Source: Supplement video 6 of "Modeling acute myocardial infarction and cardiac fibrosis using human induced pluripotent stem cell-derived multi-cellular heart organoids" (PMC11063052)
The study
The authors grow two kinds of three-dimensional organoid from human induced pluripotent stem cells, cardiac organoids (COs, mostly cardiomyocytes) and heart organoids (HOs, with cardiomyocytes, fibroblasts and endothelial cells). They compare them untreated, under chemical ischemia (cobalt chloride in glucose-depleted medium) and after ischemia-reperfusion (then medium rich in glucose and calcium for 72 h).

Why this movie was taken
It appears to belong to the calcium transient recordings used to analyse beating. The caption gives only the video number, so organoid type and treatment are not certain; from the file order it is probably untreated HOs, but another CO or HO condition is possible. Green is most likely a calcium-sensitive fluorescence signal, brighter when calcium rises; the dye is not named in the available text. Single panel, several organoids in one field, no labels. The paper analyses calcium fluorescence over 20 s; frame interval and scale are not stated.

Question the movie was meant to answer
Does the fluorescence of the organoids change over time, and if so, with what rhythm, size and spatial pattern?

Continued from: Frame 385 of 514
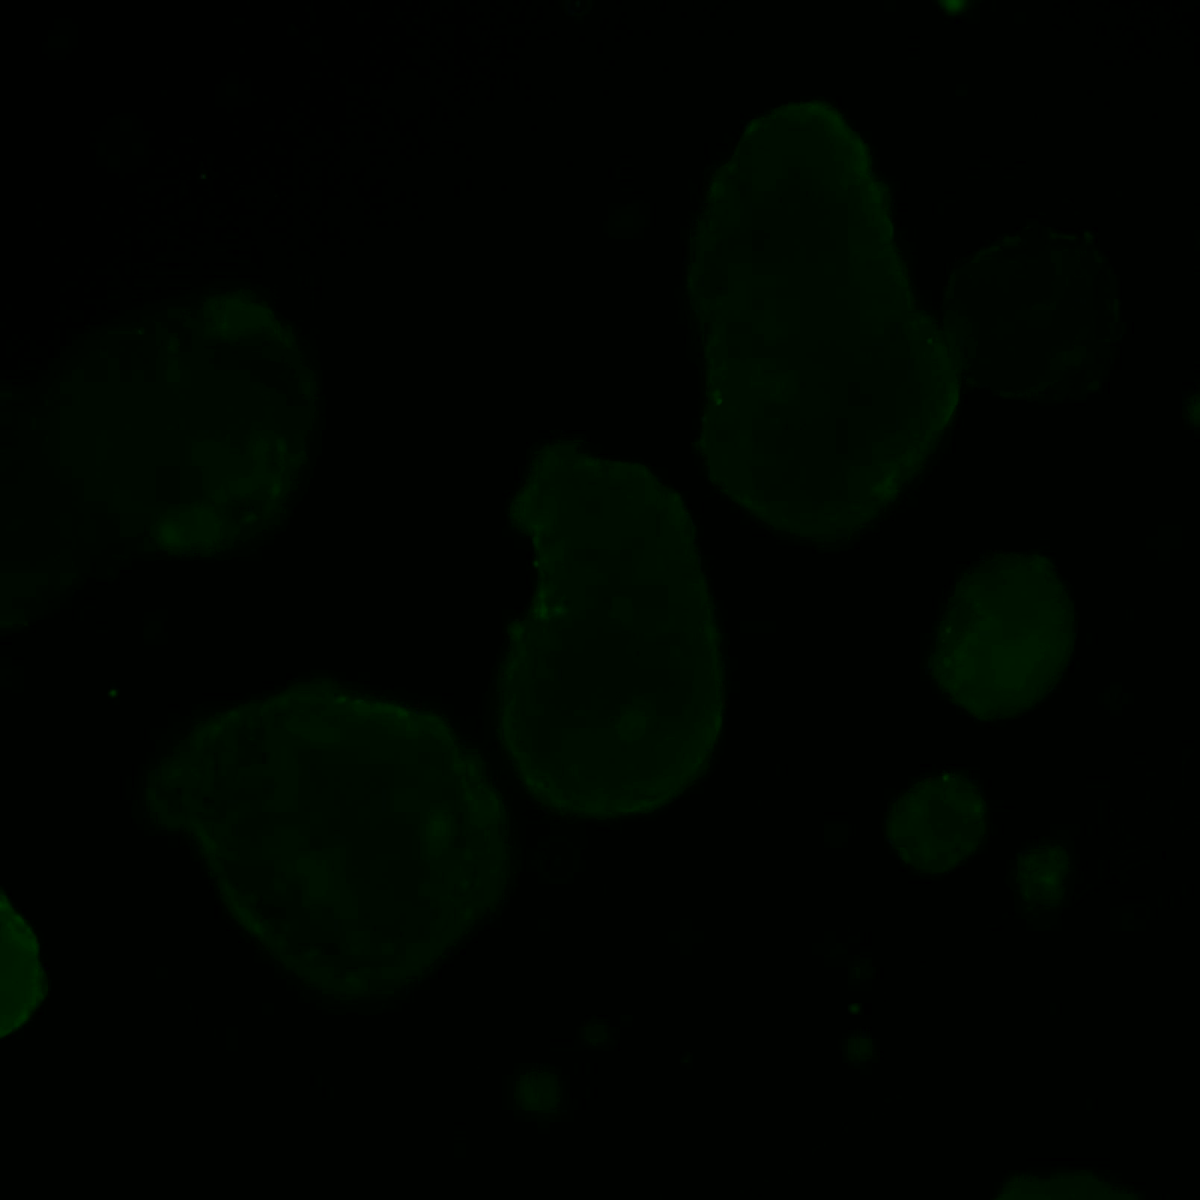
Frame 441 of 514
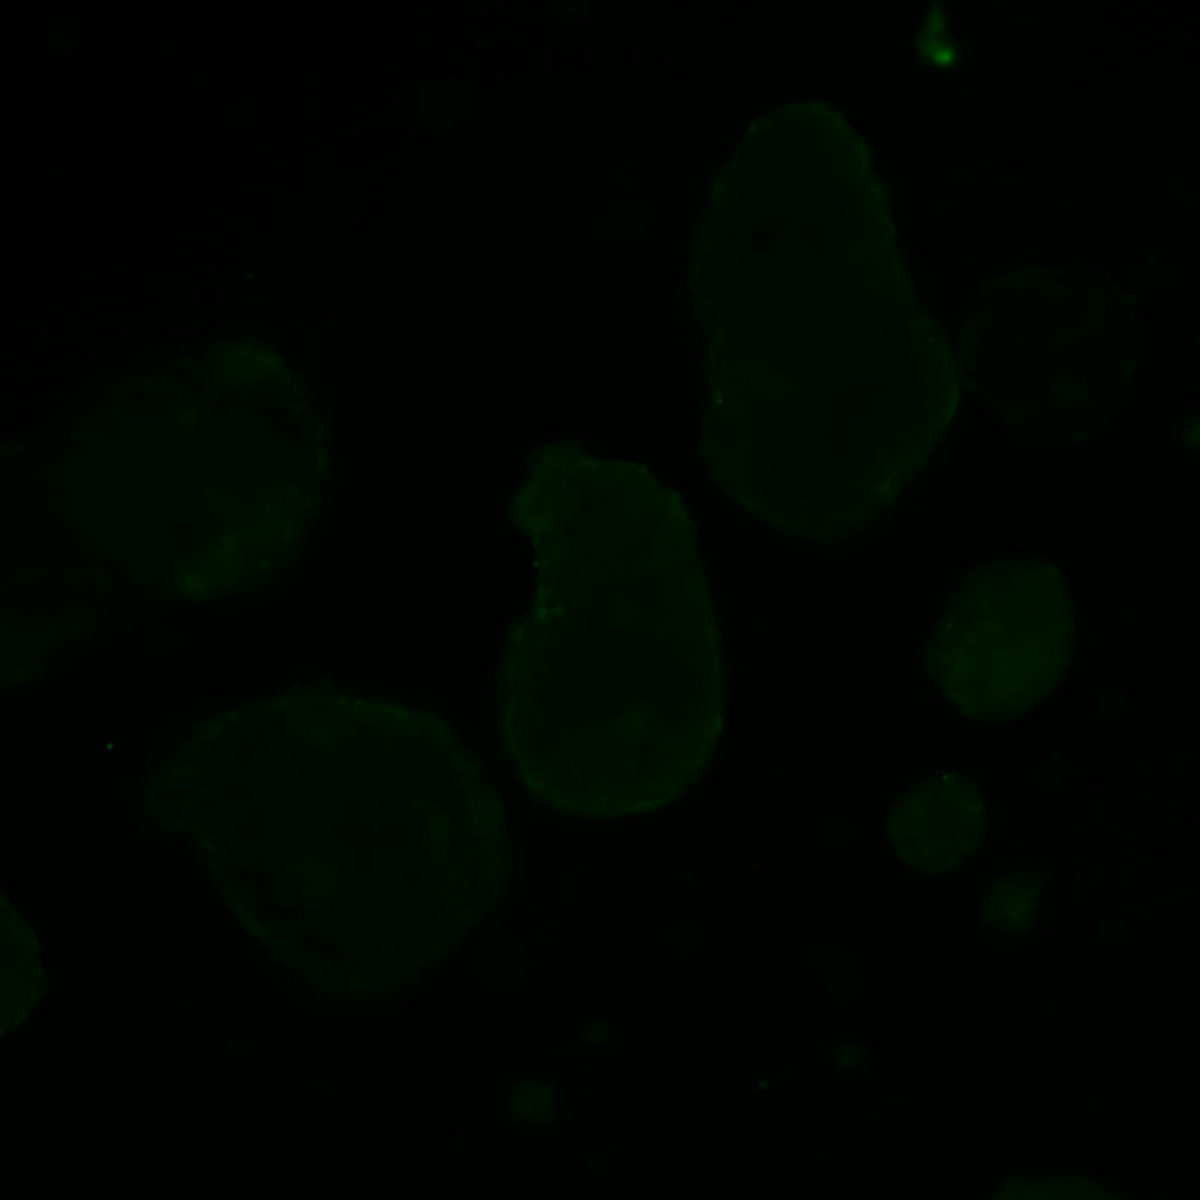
The organoids keep their usual order, with the middle pacemaker still fastest. It fires at frame 397 and again between 427 and 431, about 33 frames apart. The upper organoid fires between 408 and 413, after its usual 41 or so frames. The lower-left organoid is first seen raised at about 415, already well below its normal peak and so caught on its way down; its upstroke went unrecorded between the two pictures. An interval near its usual 40 frames therefore fits, and nothing here shows a slowed pacemaker.

The picture renews too rarely around frames 410–422 to compare how fast the upper and middle tissues clear their calcium.

The small right piece is raised at 399–404 and 423–427, and the left-edge organoid fires between 427 and 431, about 44 frames after its last beat. The tiny left piece stays at rest throughout, although a 60-frame cycle would have brought a beat near 427. Its pacemaker is therefore running late, or one impulse failed to excite it. The upper-left and larger round organoids remain silent.

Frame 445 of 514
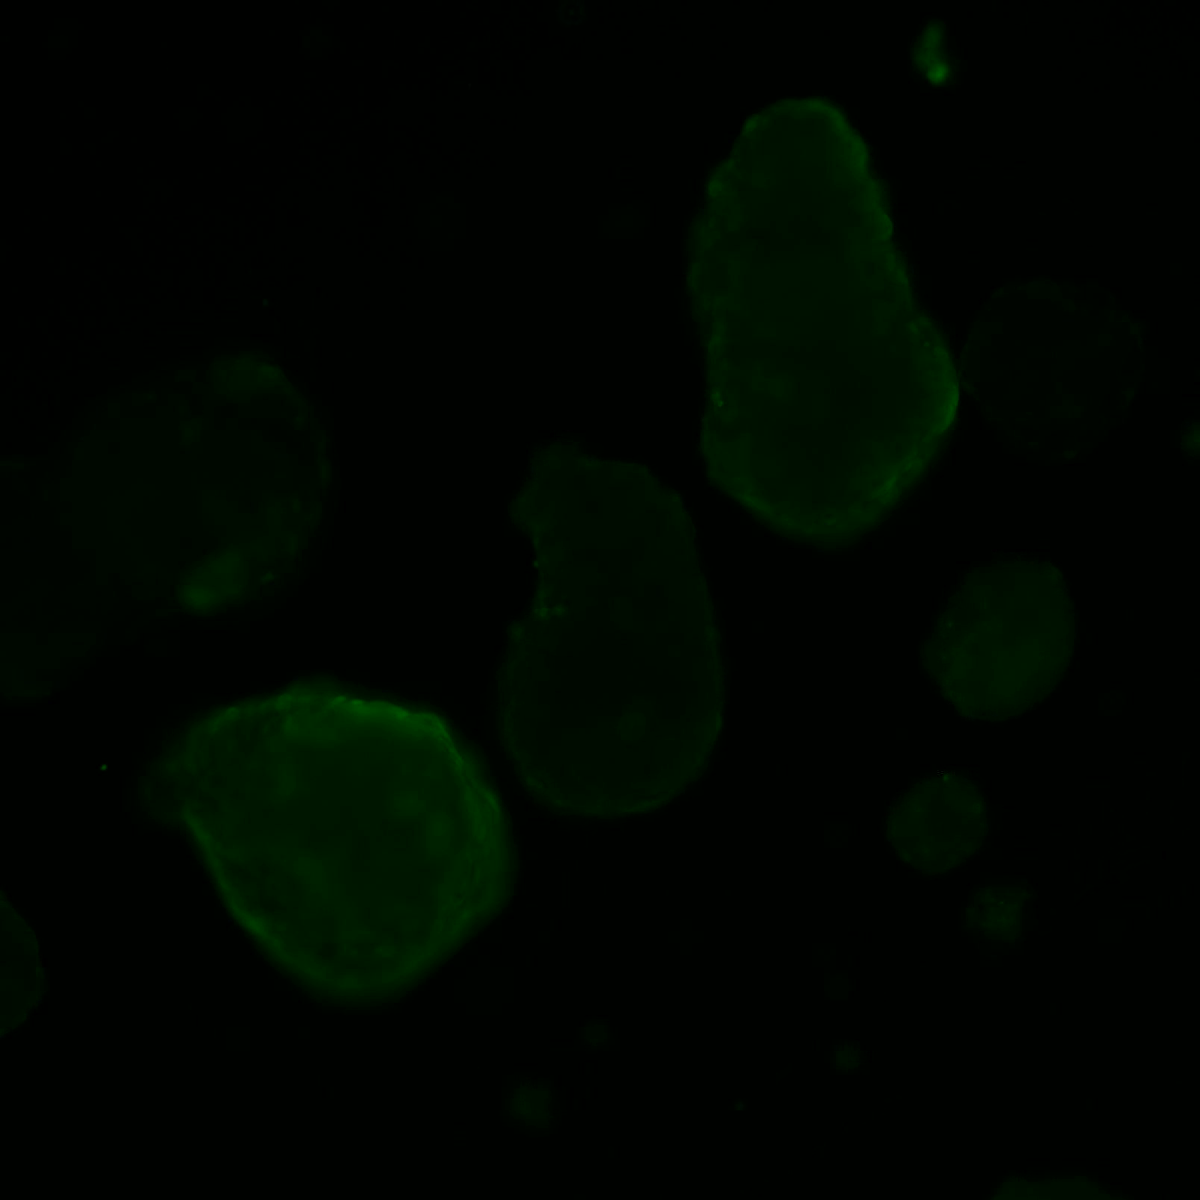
The lower-left and upper organoids are both caught in systole, at rest at frame 441 and bright throughout their main tissue by 444. The beats look early, but the recording has skipped ahead: the drifting organoids move between these two pictures as far as they usually do in about 15 frames. Both upstrokes therefore fell somewhere in that gap and fit their usual cycles of about 40 frames. Premature firing need not be invoked.

Their near-coincidence over the last few rounds follows from having almost equal periods. Direct spread looks unlikely, since the middle organoid, lying between them, stays near rest and does not fire with them.

The left-edge organoid also dims. The tiny piece now pressed against the upper-left organoid's margin brightens clearly, its first beat since about 366 and so well beyond its usual 60 frames. Its host stays dim.

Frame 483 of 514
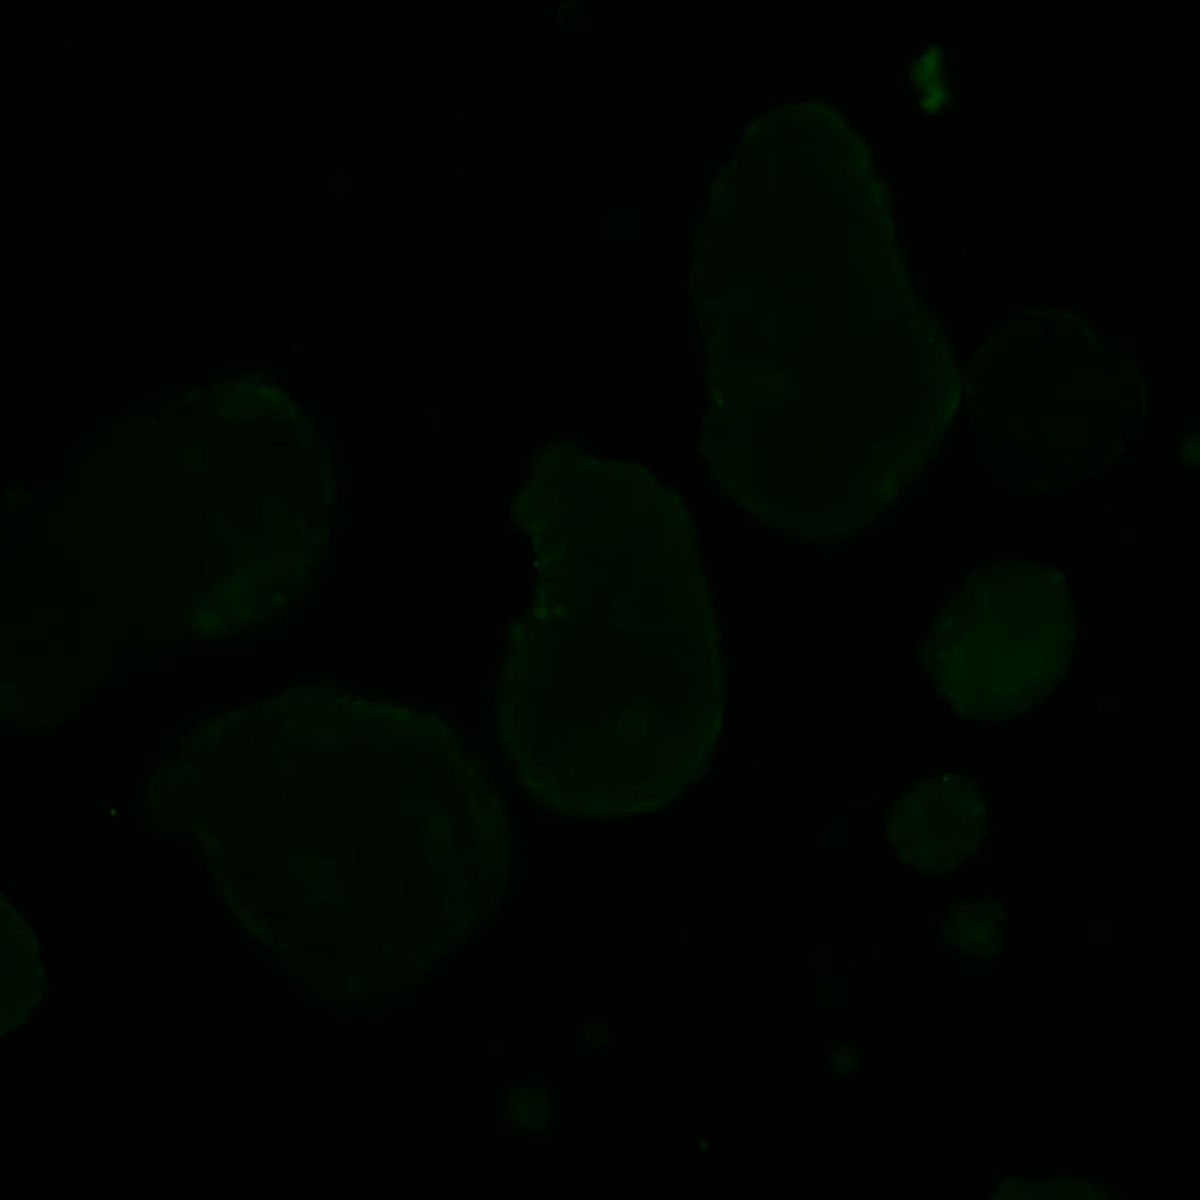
The middle and then the left-edge organoid fire while their larger neighbours return to diastole, showing again that each tissue follows its own pacemaker. The middle organoid rises between frames 459 and 462 and is nearly at rest by 477. The left-edge organoid is dim at 470, bright at 477 and partly cleared by 483. It has averaged about 44 frames per cycle since frame 122, slightly slower than the upper organoid. It rose with the upper one then but now trails it by roughly 20–30 frames, so their early coincidence was similar pacing, not coupling. The small right piece fires at 472.

The lower-left organoid still holds some calcium at 464. One picture stands still from frame 444 to 458, so its plateau is not a prolonged transient; from 459 its calcium falls at the usual rate. For the same reason neither it nor the upper organoid is overdue at 483, although both should fire soon.

The bright tiny piece on the upper-left organoid's margin dims after 459 and is at rest by about 470, confirming a beat there.

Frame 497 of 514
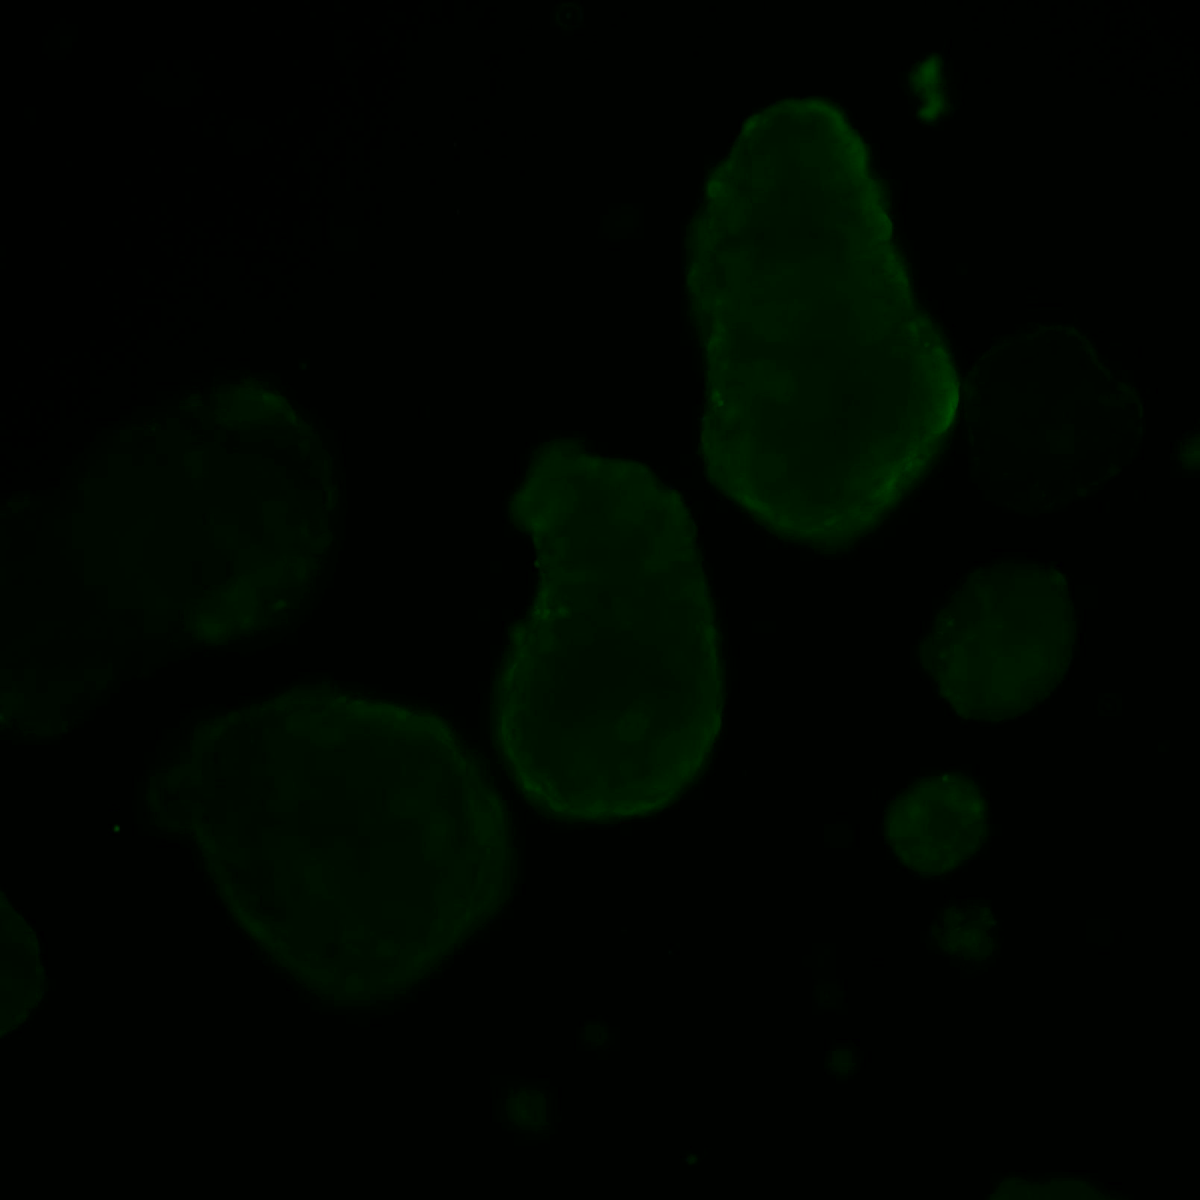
The upper, middle and lower-left organoids enter systole within about five frames of each other. Calcium floods the upper tissue between frames 491 and 495 and the middle one between 493 and 497, while the lower-left main body is only beginning to brighten at 497, its side lobe still dim. The lower-left rise is slight but already spread over the whole main body, with no leading edge. The small right piece also rises by 497, and the left-edge organoid clears.

The middle organoid keeps its pace: two cycles since frame 428–431 average about 33 frames. The upper and lower-left organoids keep theirs too. Two cycles since frame 408–415 average about 41–43 frames in each, so their apparently short and then long intervals came from the stalled picture between them, not from the pacemakers.

This second triple meeting, after the one at 329–332, is what three nearly steady rhythms of about 33, 40 and 41 frames should produce: five middle cycles match four of the other two. It does not require coupling.

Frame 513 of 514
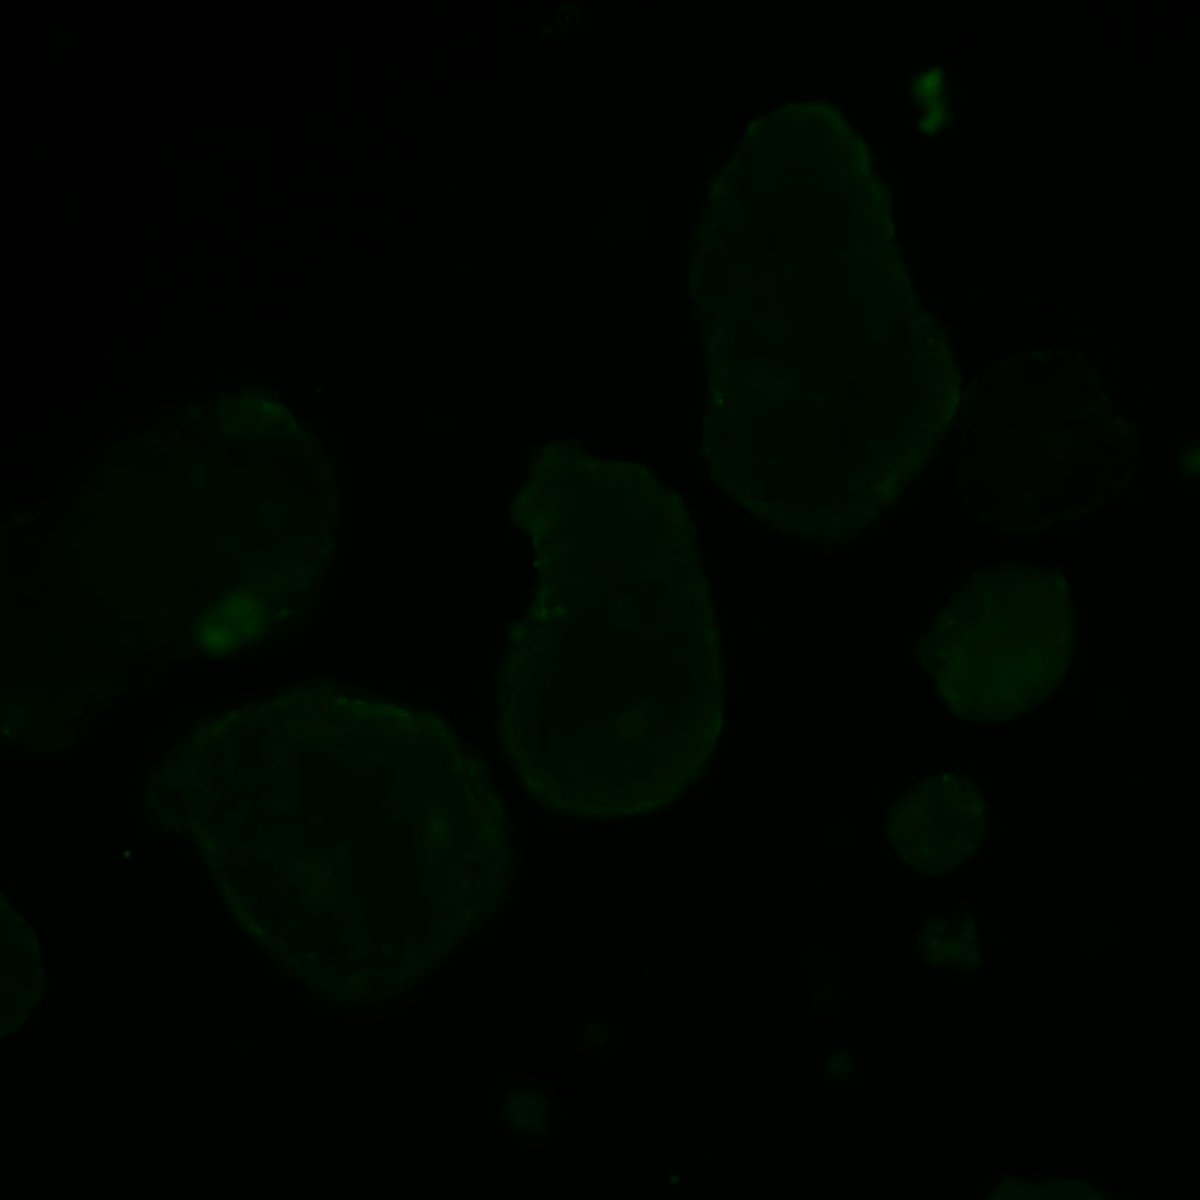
The tiny left piece starts a calcium transient on the margin of the upper-left organoid, still at rest at frame 508, clear at 510 and bright at 513. It fires within about 50–68 frames of its previous beat, back near its usual slow pace after one unusually long cycle. The host tissue stays dim, so excitation still does not visibly spread from the piece; the two only came into contact during this recording, so missing gap junctions are likely, and inexcitable host tissue remains possible.

The lower-left organoid peaks around frames 500–502 and is near diastole by 510–513, some 10–16 frames after its upstroke, as at the start of the recording, so SERCA and exchanger function show no progressive loss. The upper, middle and small right tissues also relax, the upper by about 508.

The middle organoid averages about 33 frames per cycle over the whole recording, against 40 and 41 in the lower-left and upper. Separate pacemakers therefore remain the best explanation, while treatment effects cannot be judged from this movie alone.

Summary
The organoids behave as small cardiac tissues that pace themselves. In cardiomyocytes generally, an action potential admits calcium and triggers store release, then SERCA and the sodium-calcium exchanger clear it. The presumed calcium signal here rises within about five frames and usually returns near diastole over 10–19. At frame 1 all visible tissues are dim. The lower-left organoid first fires at frames 16–19 and completes 13 beats by the end, averaging 40 frames per cycle. The middle organoid is faster (about 33), the upper similar (41), the left-edge slowing from about 41 to 44–45. The small right piece fires every 23–27 frames; the tiny left piece slows from about 43 to 60, with one longer cycle. Beats drift into coincidence (middle and lower-left at 136–139, all three large tissues at 329–332) and separate again, favouring independent pacemakers. The upper and left-edge organoids fire in step for five beats, then part.

Only about a third of the frames are new pictures, and some stand for 8–15 frames. Drifting tissue jumps ahead before each long hold, so the lower-left and upper organoids' irregular cycles around frames 410–499 are timing errors; over two cycles both keep their pace.

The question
Yes, fluorescence changes rhythmically, with a steady period in each large organoid. At roughly 36–47 beats per minute, the large organoids' rates hold only if 514 frames span 20 s.

Transient size is repeatable: the lower-left signal roughly triples on each well-sampled beat and the middle one rises by about half. Peaks and resting levels both sink slightly, probably by bleaching, but the signal is uncalibrated and light reaches the rim best. Spatially, pictures caught partway up (upper organoid at 2 and 246, lower-left at 295) show similar fractional rises across the tissue, so no travelling front is resolved. The lower-left side lobe rises only by about half. The upper-left, larger right round and faint round organoids show no clear transient at all. Treatment effects cannot be judged.

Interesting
The beating organoids move with their calcium. The lower-left lobe and nearby rim jerk outward at each transient and settle back, by about 3% of the organoid's width; the upper organoid's right flank slides downward while its left edge stays put, and the middle one's lower end shifts too. This supports excitation-contraction coupling in tissue held at some points. The upper organoid's slow sideways lean, over hundreds of frames, does not follow its beats. I am fairly sure of the movement; repeating it with a myosin inhibitor would test its cause.

Touching tissue does not share beats. The upper-left organoid drifts onto the tiny left piece around frames 184–210 and carries it along, yet stays dim when the piece fires at 246, 306, 366 and 509. Spheroids elsewhere became electrically synchronous within about seven hours of fusion culture [PMC5929561], so seconds of contact should not suffice, and the host may also be inexcitable. Leaving them together for hours, with pacing and connexin-43 staining, would separate these.

Size does not predict pace: the small right piece is fastest, the tiny left piece slowest. Pacemaker-like cell content or maturity may differ. The ranking is secure, the explanation a guess; HCN4 staining and funny-current block with ivabradine in size-matched organoids would test it.

